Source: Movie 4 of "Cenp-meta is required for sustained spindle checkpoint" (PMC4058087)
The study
The authors film dividing neuroblasts in living third-instar Drosophila larval brains, with and without the kinesin-like protein Cenp-meta, and ask how its loss affects mitosis and the spindle assembly checkpoint, the surveillance mechanism that delays anaphase when chromosomes are not correctly attached to spindle microtubules.

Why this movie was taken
It is the wild-type control for movies of cenp-meta mutant cells. The neuroblast expresses GFP-Mad2, which shows where the checkpoint protein Mad2 is; brighter means more Mad2. There is no separate marker for chromosomes, spindle or membrane. Single panel, shown in grey in this file (the caption calls it green). Spinning-disk confocal, 100x lens, 21°C; each frame is a maximum projection of seven z-steps 1 µm apart. Frames are 20 s apart for 16.3 min (50 frames). No clock or scale bar is visible in the first and last frames; pixel size is not given. Neighbouring cells may also be visible.

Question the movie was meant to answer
Where is Mad2 in a wild-type neuroblast as it goes through mitosis, and does its distribution or brightness change over time?

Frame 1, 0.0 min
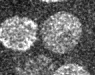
A larval brain neuroblast is a stem cell that divides asymmetrically, renewing itself and budding off a smaller ganglion mother cell. Before it separates its chromosomes, each kinetochore must attach to spindle microtubules. From other work, unattached kinetochores recruit Mad1-bound Mad2 and convert free Mad2 into the form that helps inhibit APC/C-Cdc20, which keeps cyclin B and securin from being degraded. Attachment strips Mad2 away, partly by dynein carrying it poleward, and silences the signal. In interphase fly cells, Mad2 is mostly nuclear and at the nuclear envelope. This control asks where GFP-Mad2 goes in a normal mitosis, as a baseline for cells without Cenp-meta.

At the start, Mad2 is concentrated in several rounded compartments, well above the dim surroundings. In the left one it is enriched in uneven patches along the edge, with a weaker interior and a small round area that excludes it; the larger neighbour holds it more evenly and more faintly. I see no discrete spots that clearly stand out as kinetochores, nor a spindle-shaped enrichment. The left pattern probably reflects nuclear Mad2 before envelope breakdown, but without a membrane or chromosome marker, whole rounded cells with cytoplasmic Mad2 remain possible, so the mitotic stage is still open.

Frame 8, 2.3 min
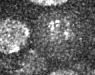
The neuroblast to the right of the left-hand nucleus enters prometaphase: its nuclear envelope becomes leaky, and Mad2 moves from a nuclear pool onto what are most likely unattached kinetochores. Foci are distinct by 1.3 min, while the nucleus is still outlined but already paler, so Mad2 loading starts before the nuclear pool is fully lost. Over the next minute the boundary fades and Mad2 becomes a haze extending beyond the old nucleus, as expected if soluble protein mixes into the larger cytoplasm. This settles the earlier doubt: that compartment was a nucleus, not a whole cell. The haze stays strongest in the middle of the old nucleus; in other work, fly neuroblasts take their nuclear pores apart but keep a fenestrated envelope around the spindle [PMC8491657], which may help hold some Mad2 there.

By 2.3 min the foci are few and fall into two groups, a main cluster on the side nearer the left nucleus and a smaller set on the opposite side. Each focus probably combines several of the 16 kinetochores of a diploid fly cell, and the grouping may reflect centromeres clustered since interphase. The checkpoint is presumably on. The left nucleus keeps its Mad2 and patchy edge enrichment, so dispersal is specific to the dividing cell rather than bleaching.

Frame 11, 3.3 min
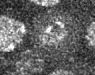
Prometaphase kinetochores are being moved around while Mad2 stays on some and falls on others, so the checkpoint is probably still signalling. The main Mad2 cluster first gathers into a curved clump at 2.7 min, then appears as two well-separated bright foci by 3.0 min, as expected if early microtubule contacts pull chromosomes apart. The smaller foci on the other side of the former nucleus weaken into a patchy signal by 3.3 min. Attachment and Mad2 stripping could explain this uneven loss, but merging or movement out of the imaged depth could too, and individual kinetochores cannot be followed.

A faint Mad2 haze is now somewhat stronger beside and between the foci than in the surrounding cytoplasm. This may be an early spindle-associated pool, which other work reports in fly cells, but it has no clear spindle shape yet. The neighbouring nucleus keeps its Mad2; its shift, shared by the other nuclei, is tissue drift.

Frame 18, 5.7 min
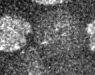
Kinetochores in the dividing neuroblast are losing Mad2, so the checkpoint signal is probably fading as attachments mature. The loss is not steady: at 3.7 to 4.0 min, Mad2 marks several bright foci around a darker centre, perhaps chromosomes that exclude the protein. Foci also strengthen on the side that had dimmed at 3.3 min, so that dimming was not lasting Mad2 stripping.

By 4.7 min the foci are spread over a longer, oblique zone, consistent with microtubules moving and aligning chromosomes. From 5.0 to 5.3 min they dim and part of the signal becomes streaks along that zone; by 5.7 min only a short streak and weak spots remain above the haze. Dynein carrying Mad2 poleward along kinetochore fibres could produce such streaks, but so could neighbouring kinetochores aligned in projection; without a spindle marker, pole and plate cannot be told apart.

The neighbouring nucleus stays bright, arguing against bleaching. No separation of chromosome sets is evident, so anaphase cannot be called.

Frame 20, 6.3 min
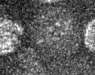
The dividing neuroblast is still in the late, low-Mad2 part of its attachment phase, with a few kinetochores probably not yet fully stripped. At 6.0 min two compact foci stand out again, close to where the streak and the weak spot were at 5.7 min. By 6.3 min the one nearer the left nucleus has faded to a dim streak, and the other is a weak spot among scattered faint patches. A one-frame rise like this is too brief to call checkpoint reactivation. Kinetochores briefly losing and regaining microtubules could cause it, but so could sites overlapping in projection or moving in depth.

The persistence of foci means the fall at 5.7 min was not complete silencing. In other work even a few unattached kinetochores can hold off anaphase, and no two sets of chromosomes can be seen separating here. A faint, broad Mad2 haze remains, without a clear spindle outline. The flanking nuclei keep their strong Mad2, with a bright rim now evident on the right one, as expected for intact envelopes.

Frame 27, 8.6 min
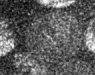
The dividing neuroblast's last Mad2-rich kinetochores lose most of their signal, so the checkpoint is probably close to silenced. The loss is again uneven: Mad2 marks several weak foci at 6.7 min, then one dominant focus with weaker companions at 7.0 min. That focus may be a late-attaching kinetochore, or several overlapping in projection. It gives way to a short streak at 7.3 min, and only faint central patches remain at 8.0 min. At 8.3 min a compact focus stands out once more near the cell centre, for a single frame, so a kinetochore or a small group may still carry Mad2 at that time. Microtubule capture followed by Mad2 stripping fits the overall decline best, and the flanking nuclei, still bright, argue against bleaching.

At 8.6 min Mad2 forms a thin oblique line. It could be protein carried along a kinetochore fibre or residual Mad2 on aligned kinetochores, but it is weak and seen only once. Mad2 otherwise remains as a diffuse haze through the rounded cell, showing that loss from kinetochores does not mean loss from the cell. No separating sets or new nuclei are visible, so anaphase onset remains undetermined.

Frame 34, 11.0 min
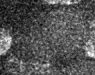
The dividing neuroblast loses its last visible kinetochore Mad2 and then begins to divide: the cell lengthens and a cleavage furrow starts to form. The thin line is gone by 9.0 min and no lasting focus replaces it, unlike the dips at 5.7 and 8.0 min, so the checkpoint is probably silenced and APC/C-Cdc20 free to act. Mad2 stays as a haze throughout the cell, as expected if it has been released rather than destroyed and no new envelope is concentrating it.

The haze outlines a nearly round cell until 10.0 min. By 10.6 min the cell is egg-shaped, with its narrower end toward the left nucleus, and by 11.0 min its free flank steps inward, having lost about 40% of its distance from the division axis since 10.0 min. Elongation and furrowing place anaphase onset most likely between 9.0 and 10.3 min, although no chromosomes are seen to separate. This fits other wild-type neuroblasts, where kinetochore Mad2 disappears about 1.8 min before anaphase [PMC4660220] and furrowing starts about 2 min after it [PMC4544045]. The elongation runs roughly across the 8.6 min line, which favours that line having been kinetochores on a plate.

The right nucleus turns patchy, with a paler interior at 10.0 min. Drift or depth could explain this, so I do not call it mitotic entry.

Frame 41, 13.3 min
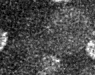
The neuroblast completes most of its cleavage in this interval, pinching off a small daughter from a large one. The furrow deepens from 11.3 min, and by 12.0 min the Mad2 haze outlines a large rounded cell next to the upper nucleus, joined by a narrow neck to a much smaller, dimmer body beside the left nucleus. By 13.0 to 13.3 min the neck no longer rises clearly above the surroundings. Such unequal cleavage fits the neuroblast's asymmetric division, with the small body as the ganglion mother cell, and it means that anaphase has already occurred. Whether the two cells have fully separated cannot be told without a membrane marker.

Mad2 remains diffuse in both, so neither has yet rebuilt a nucleus that concentrates it, and kinetochores stay free of lasting Mad2; a faint pair of specks at 13.3 min appears once. The small cell's dimness may only reflect its thinness in projection or a deeper position.

Below the furrow, Mad2 outlines an oval with a bright partial rim at 11.6 min, then fills it patchily. It lies beside the furrow rather than inside either daughter, and patches were already there at 11.0 min, so it is most likely a neighbouring nucleus coming into view. The right nucleus is again compact and bright, which supports not having called its patchiness mitotic entry.

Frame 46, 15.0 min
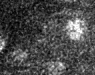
Both daughters leave mitosis: their nuclei are re-forming and importing Mad2, which reverses its dispersal at envelope breakdown. In the large daughter, Mad2 begins to gather faintly at 14.0 min, is a vague patch at 14.3 min, becomes distinct by 14.6 min and is compact and bright by 15.0 min. Most of the rise in brightness occurs within about 40 s, between 14.3 and 15.0 min. Mad2 fills an irregular area rather than isolated foci, which argues for nuclear uptake over checkpoint reactivation; darker gaps may be chromatin that is still condensed. In other neuroblasts the envelope reseals about 200 s after anaphase onset [PMC8491657], which is compatible with anaphase about 9 to 10 min into this movie.

A smaller, fainter patch appears in the small daughter near the left nucleus at 14.6 min and is clearer by 15.0 min, when it is about two-thirds as wide as its sister. Its place in the smaller product of the cleavage identifies it as the probable ganglion mother cell nucleus, with the larger one the renewed neuroblast. Depth may contribute to its dimness and to its apparently later start.

This pair confirms that the patchy oval beside the furrow is a neighbouring nucleus, not a daughter.

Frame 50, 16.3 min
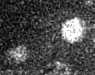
The daughter nuclei keep importing Mad2, completing its cycle from nucleus to kinetochores to cytoplasm and back. In the presumed neuroblast nucleus, the steepest brightening is already over by 15.0 min; Mad2 now climbs more gently while the irregular patch fills into a broad, nearly round body, about a fifth wider by 16.3 min. Its total Mad2 therefore still rises strongly. The outline expands as expected if the nucleus swells by import; the dark gaps shrink, perhaps because chromatin decondenses, but about a third of the nucleus is at display saturation, which would hide gaps and any plateau. The haze around it weakens, consistent with import draining the cytoplasmic pool.

The other nucleus also brightens steadily, its excess over the surrounding cytoplasm rising about 1.7-fold from 15.0 to 16.3 min, yet it stays fainter and only about two-thirds as wide as its sister. It barely widens after 15.6 min. This fits other neuroblasts, where the neuroblast nucleus grows extensively after resealing because it inherits most of the nuclear-membrane reserve, while the ganglion mother cell nucleus stays small [PMC8491657]. Depth or slower import could add to its dimness. No kinetochore-like foci return in either daughter, consistent with a checkpoint that stays off after exit.

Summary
Unattached kinetochores recruit Mad2, which helps inhibit APC/C-Cdc20; microtubule attachment removes it and lets anaphase begin. In this neuroblast, Mad2 starts in a large nucleus (0.0 min). Foci appear by 1.3 min while the nucleus is still outlined, and by 2.3 min the nuclear pool has dispersed into the cell as the envelope becomes leaky. Kinetochore foci are prominent from 1.3 to about 5.3 min, then fall unevenly, with brief returns at 6.0, 6.7 to 7.0 and 8.3 min. The last trace is a thin line at 8.6 min, gone by 9.0 min. Mad2 then stays diffuse while the cell elongates from about 10.3 min and a furrow forms by 11.0 to 11.3 min, pinching a small daughter from a large one by about 13 min. Anaphase onset, not seen directly, therefore probably falls between 9.0 and 10.3 min. From 14.0 to 14.3 min Mad2 gathers in the large daughter's re-forming nucleus and from 14.6 min in the small daughter's. Neighbouring interphase nuclei stayed bright while in view, so bleaching does not explain the loss.

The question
Mad2 moves from the nucleus to kinetochores, then to a diffuse cytoplasmic pool, and finally back into the daughter nuclei. Its distribution and local brightness therefore change strongly. The movie answers this clearly for the overall cycle: nuclear at 0.0 min, focal at 3.3 min, nearly lost from kinetochores at 8.6 min, diffuse in both dividing halves at 12 to 13 min and nuclear again at 16.3 min. The order fits other wild-type neuroblasts, where kinetochore Mad2 vanishes about 1.8 min before anaphase [PMC4660220]. It answers only partly for finer points. Kinetochores are inferred without a marker, a spindle-region pool is suggested only by the stronger central haze in prometaphase, and checkpoint silencing and anaphase onset are bracketed rather than timed. This is one cell.

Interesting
First, the presumed neuroblast nucleus becomes far brighter and about one and a half times wider than its sister, and brighter than the mother nucleus at 0.0 min. The small new nucleus may concentrate inherited Mad2. The sister difference fits known unequal nuclear growth [PMC8491657], but depth could exaggerate it and saturation hides its full size. Volumetric imaging with a membrane marker and a control nuclear-import reporter would test this.

Second, the zone of foci from about 4.7 to 7.3 min lies nearly along the axis later joining the daughter nuclei, whereas the 8.6 min line lies roughly across it. Mad2 may thus mark chromosomes or poleward streams spread along the spindle first, and residual Mad2 on an aligned plate last. I am moderately unsure: the line is one weak frame, and the spindle could have rotated. Co-imaging kinetochores and tubulin would decide.

Third, Mad2 foci fade and return before the final loss, perhaps as attachments form, fail and are corrected. My confidence is low because overlap and depth can mimic this. Faster volumetric tracking of marked kinetochores, with and without Aurora B inhibition, would test it.

